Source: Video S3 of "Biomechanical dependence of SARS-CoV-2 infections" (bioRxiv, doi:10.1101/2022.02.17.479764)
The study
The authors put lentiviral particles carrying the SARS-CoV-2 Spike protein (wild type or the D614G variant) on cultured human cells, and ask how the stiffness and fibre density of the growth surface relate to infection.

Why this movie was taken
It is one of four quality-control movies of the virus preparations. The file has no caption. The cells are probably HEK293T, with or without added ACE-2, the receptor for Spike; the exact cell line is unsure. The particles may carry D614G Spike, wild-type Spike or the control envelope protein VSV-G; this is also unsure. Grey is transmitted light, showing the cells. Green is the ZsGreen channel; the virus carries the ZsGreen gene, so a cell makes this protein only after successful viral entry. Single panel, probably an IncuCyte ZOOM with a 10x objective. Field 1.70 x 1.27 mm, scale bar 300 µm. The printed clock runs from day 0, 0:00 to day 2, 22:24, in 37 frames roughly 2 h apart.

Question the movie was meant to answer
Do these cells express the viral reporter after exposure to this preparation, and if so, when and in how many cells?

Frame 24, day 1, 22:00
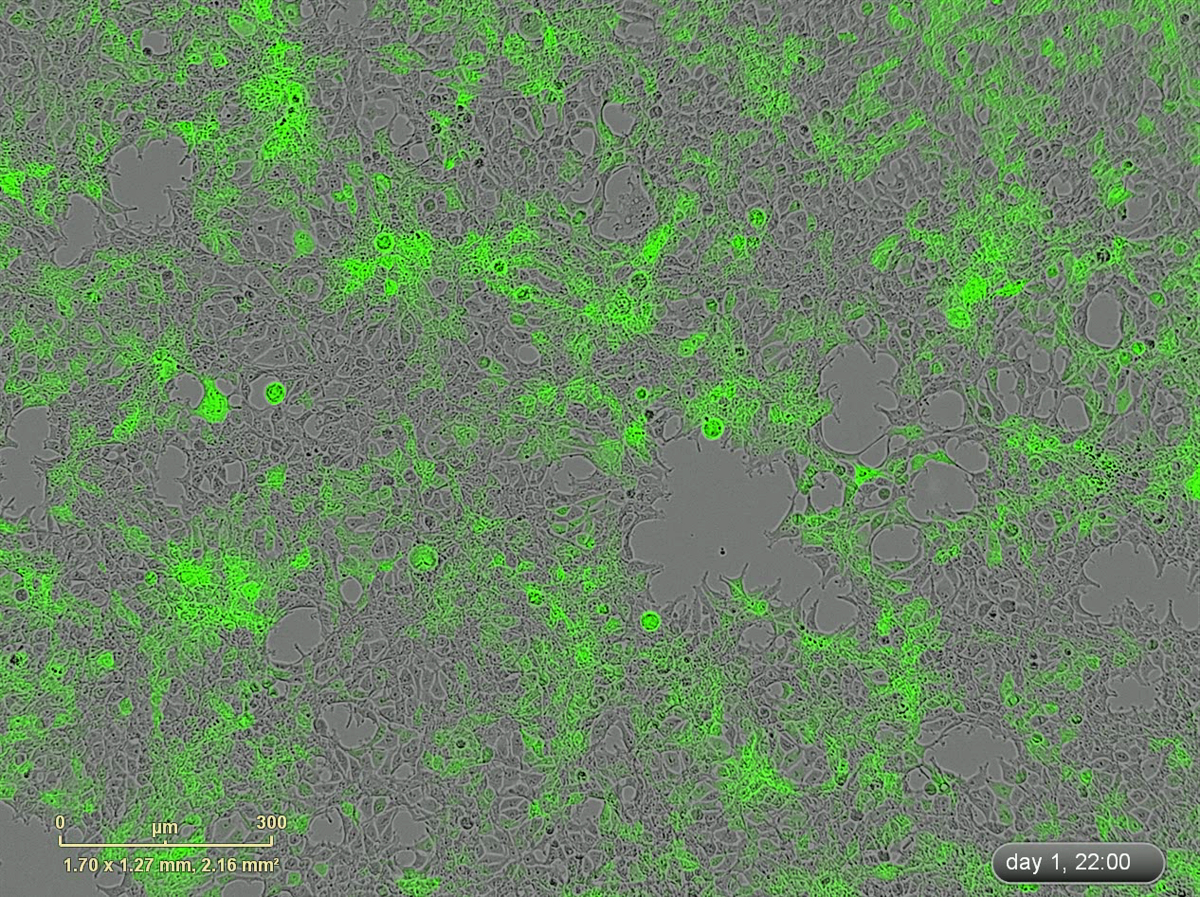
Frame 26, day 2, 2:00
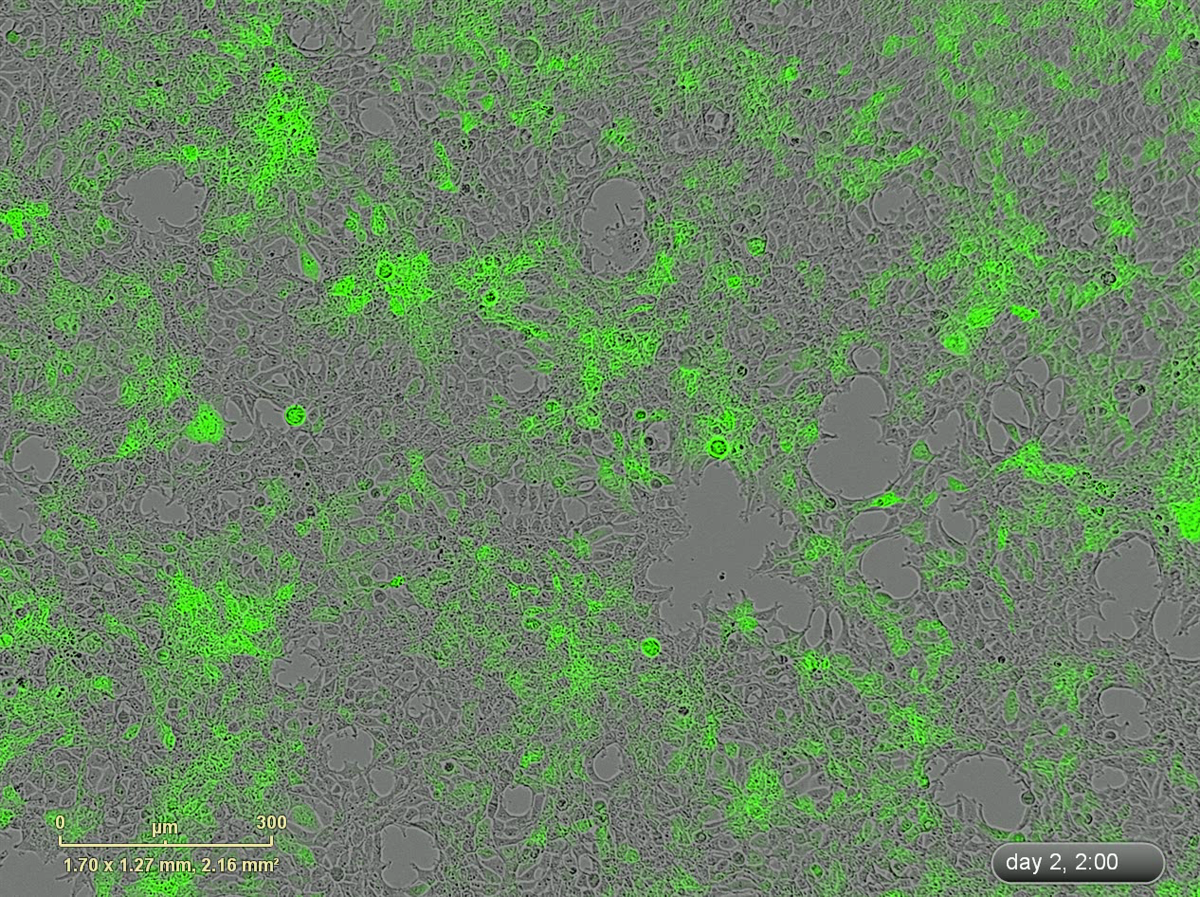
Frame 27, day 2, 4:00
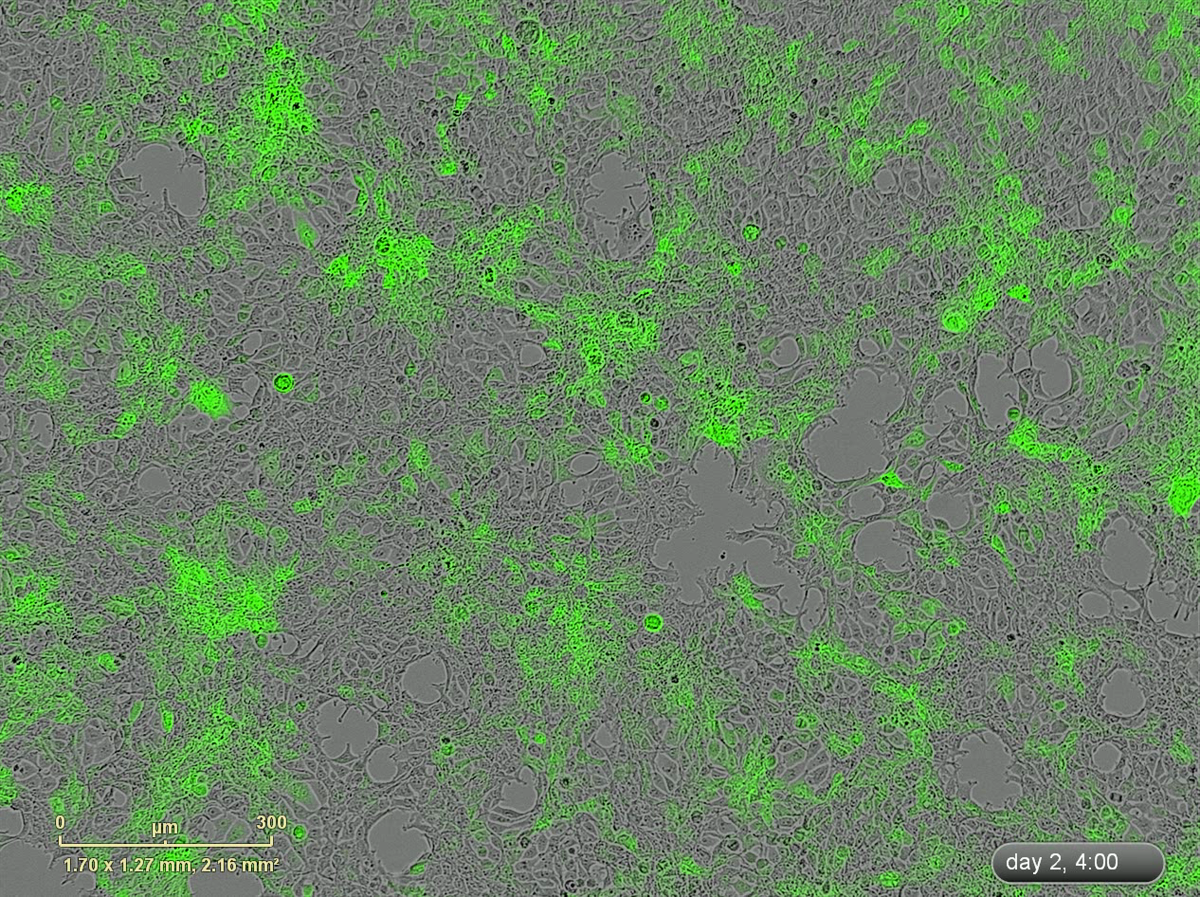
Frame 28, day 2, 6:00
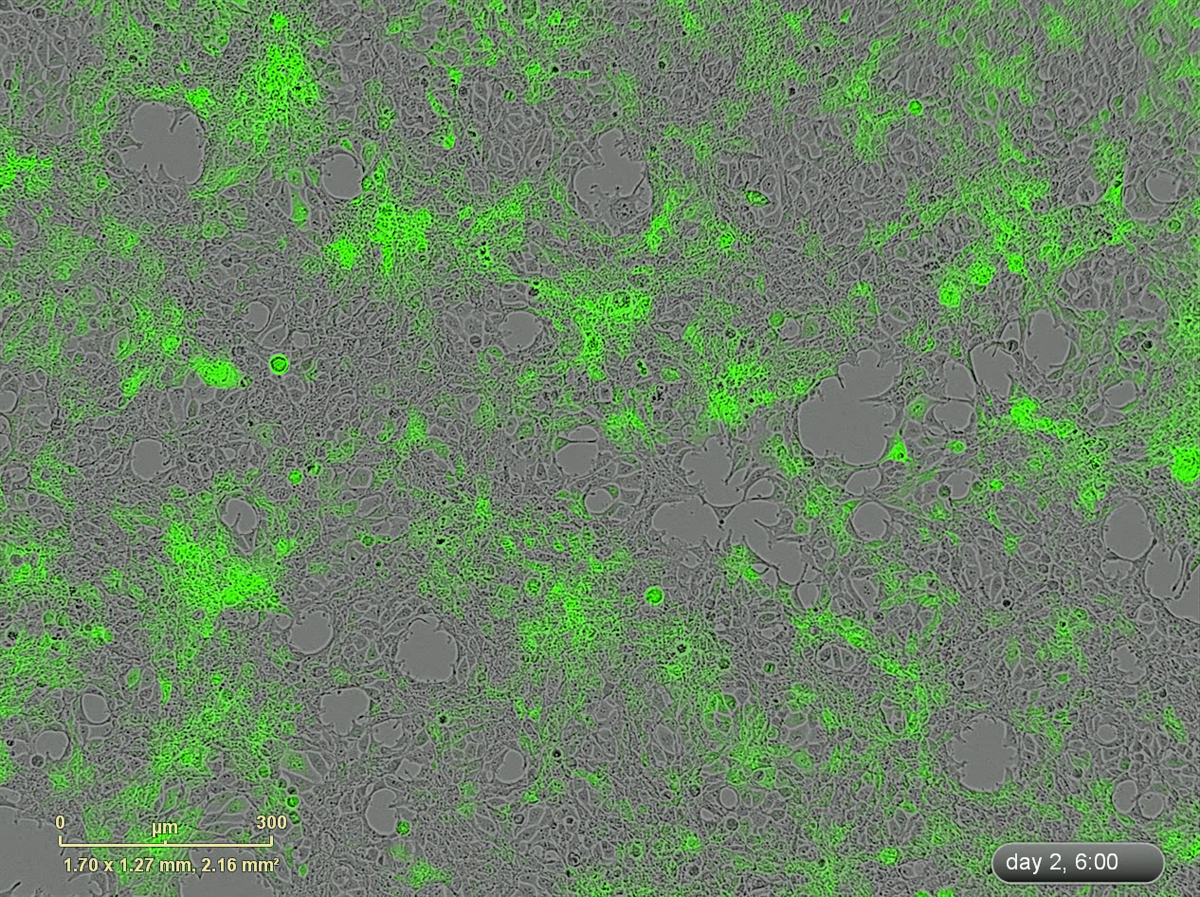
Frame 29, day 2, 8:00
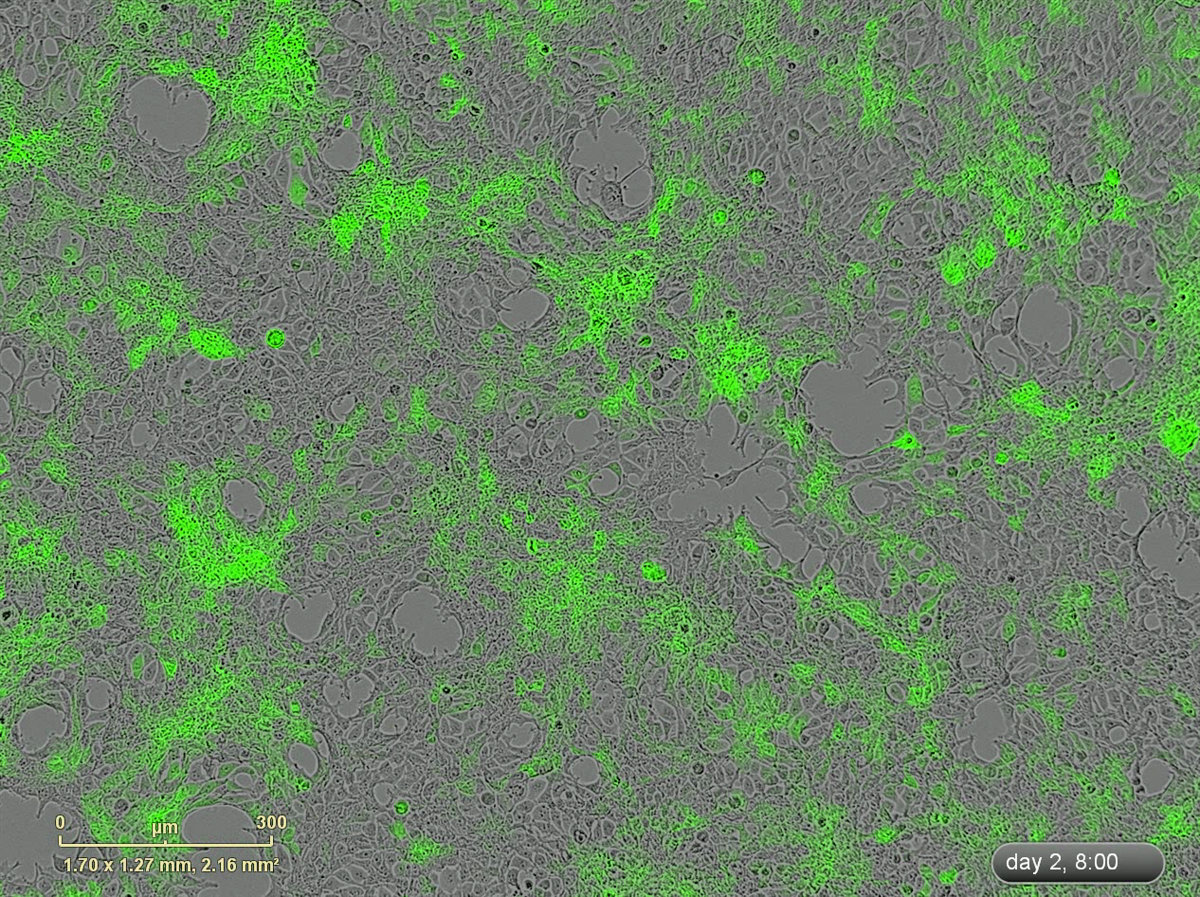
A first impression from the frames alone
Holes open almost only among broad, thin, mostly unlabelled cells, while dense ZsGreen-positive clusters stay intact. The notes measured hole rims as about a tenth positive, against over two fifths of the sheet away from them. The holes are rounded or lobed and little debris is seen, which suggests tension-driven rupture or dewetting rather than death. Mechanical heterogeneity that follows reporter status matters in a study of mechanics and infection. Positive clusters might contract and stretch their unlabelled neighbours, or density may drive both patterns. The culture without ACE-2 has similar open area without clear expression, so transduction is not required for holes.

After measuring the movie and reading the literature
Cell-sheet holes open where cells lie thin
In one crowded sheet of human cells, 27 of 32 new holes opened in its less reporter-positive half, among broad thin cells, but 28 holes also opened in similarly coarse sheet in a culture without visible reporter, so expression is not needed and its extra effect is unresolved.

Two tests that would decide the cause cannot be done on these files: counting cells in the crowded areas and measuring force. Cause is therefore inferred.

New rounded holes do keep opening in this sheet. After drift correction, 32 appear in frames 20-36 at sites with little or no hole in the three previous frames. Twenty-seven of 32 lie in the less reporter-positive half of the sheet, and 22 of 32 where it is also coarse, meaning broad cells (8.8 expected). ZsGreen covers 15% of the surroundings one frame before opening, against 37% at random places. It is a strong bias, not a rule: five births lie in the greener half and some rims contain positive cells.

Expression is not needed. S4, the culture without ACE-2 and without visible reporter, has 28 births in equally coarse sheet. S1, rich in positive cells, has three and nearly closes. Each is one field, and cell line and preparation are uncertain, so these comparisons are not matched experiments.

Whether reporter status adds anything in S3 is unresolved. Matching sites on fineness and contrast removes most or all of the green deficit (rank 0.43 raw, 0.48 overlay-corrected). Matching on fineness, on a corrected fine/coarse band ratio, or on both leaves a deficit (ranks 0.27, 0.36, 0.35; all p<0.01). The contrast measure almost duplicates green, so it may over-correct; the others may under-correct. I favour spreading as the shared setting, at about 0.55.

Positive areas converge in 10 of 10 usable frame pairs of S3, which would suit the idea that they stretch their neighbours. Yet births are no nearer bright clusters than equally unlabelled points, S1 does not converge, and unlabelled S4 gives a weaker similar signal. Smooth, rounded rims suggest tension, but none was measured. Dark bodies are not enriched at birth sites (1 to 3 of 32, as expected), but that detector is unvalidated and 2 h sampling could miss extrusion.

The preprint, read in full with all four main figures, uses the movies only as infection controls. Hole opening by contractility and density fluctuation is known in smooth-muscle sheets. What remains new is a position bias in one field: real, modest in interest, and not yet separated from cell density. Density-matched sorted positive and negative sheets with nuclear labels would separate them.

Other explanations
(1) Positive areas contract and stretch unlabelled neighbours, about 0.2. For: time-antisymmetrised velocimetry shows positive areas converging relative to low-green ones in 10 of 10 usable S3 frame pairs (difference -13.0e-3 per 2 h, 0 of 200 torus shifts), and the residual green deficit above. Against: births are no nearer bright clusters than points of equal green (rank 0.50, p=0.9, n=32); S1 shows no convergence (+0.6e-3, 5 of 11 pairs) and 3 births; unlabelled S4 fine-textured regions also converge (-4.8e-3, 7 of 8 pairs, p=0.035), and its edge haze gives a similar spurious 'green' result (-5.5e-3), so velocimetry can mislead. The first version failed time reversal.
(2) Intrinsic difference in adhesion or spreading between positive and negative cells, without pulling, about 0.15. For: same residual deficit. Against: S4 opens as many holes without visible reporter.
(3) Cell death, about 0.07. Dark compact bodies lay within 35 px of 1, 2 and 3 of 32 births at one, two and three frames before (expected 1.3, 1.4, 1.6). The detector finds only 3-20 bodies per frame, was not validated, and failed before completing S4; by eye a few sites have a dark rounded cell nearby. Extrusion within 2 h cannot be excluded.
(4) Segmentation/drift artefact, about 0.03.

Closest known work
Nearest opened: PMC10008632 (passages): contractility opens holes in smooth-muscle sheets, probably at local density fluctuations, followed by clustering and active dewetting. Same: holes open in a living sheet with uneven density beside compacting aggregates. Differs: smooth muscle on glass, no virus. PMC13469578 (passages): model of spontaneous holes from local stretching, citing MDCK experiments on soft gels; stiffer gels kept sheets intact, unlike these cells (probably HEK, on probably stiff plastic). It cites 'Active hole formation in epithelioid tissues' (Lv 2024), not opened. PMC9257086 (abstract only): uninfected cells squeeze out bacterially infected ones. Left as new: only the reporter-sorted position of holes in one S3 field, and a possible residual beyond density.

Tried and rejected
Gradient/variance fineness and raw local-extremum counts were distorted by the green overlay: the raw count missed S3 births (rank 0.54) though it found S4's (0.27). Overlay inversion is approximate. Births from capped registration were replaced by; un-normalised velocimetry by a check. S4 'green' is edge haze; one S4 green rank reached p=0.008 at two frames before, in the opposite direction, and is not interpreted. Dark-body test incomplete. Searches in checks gave no closer paper.

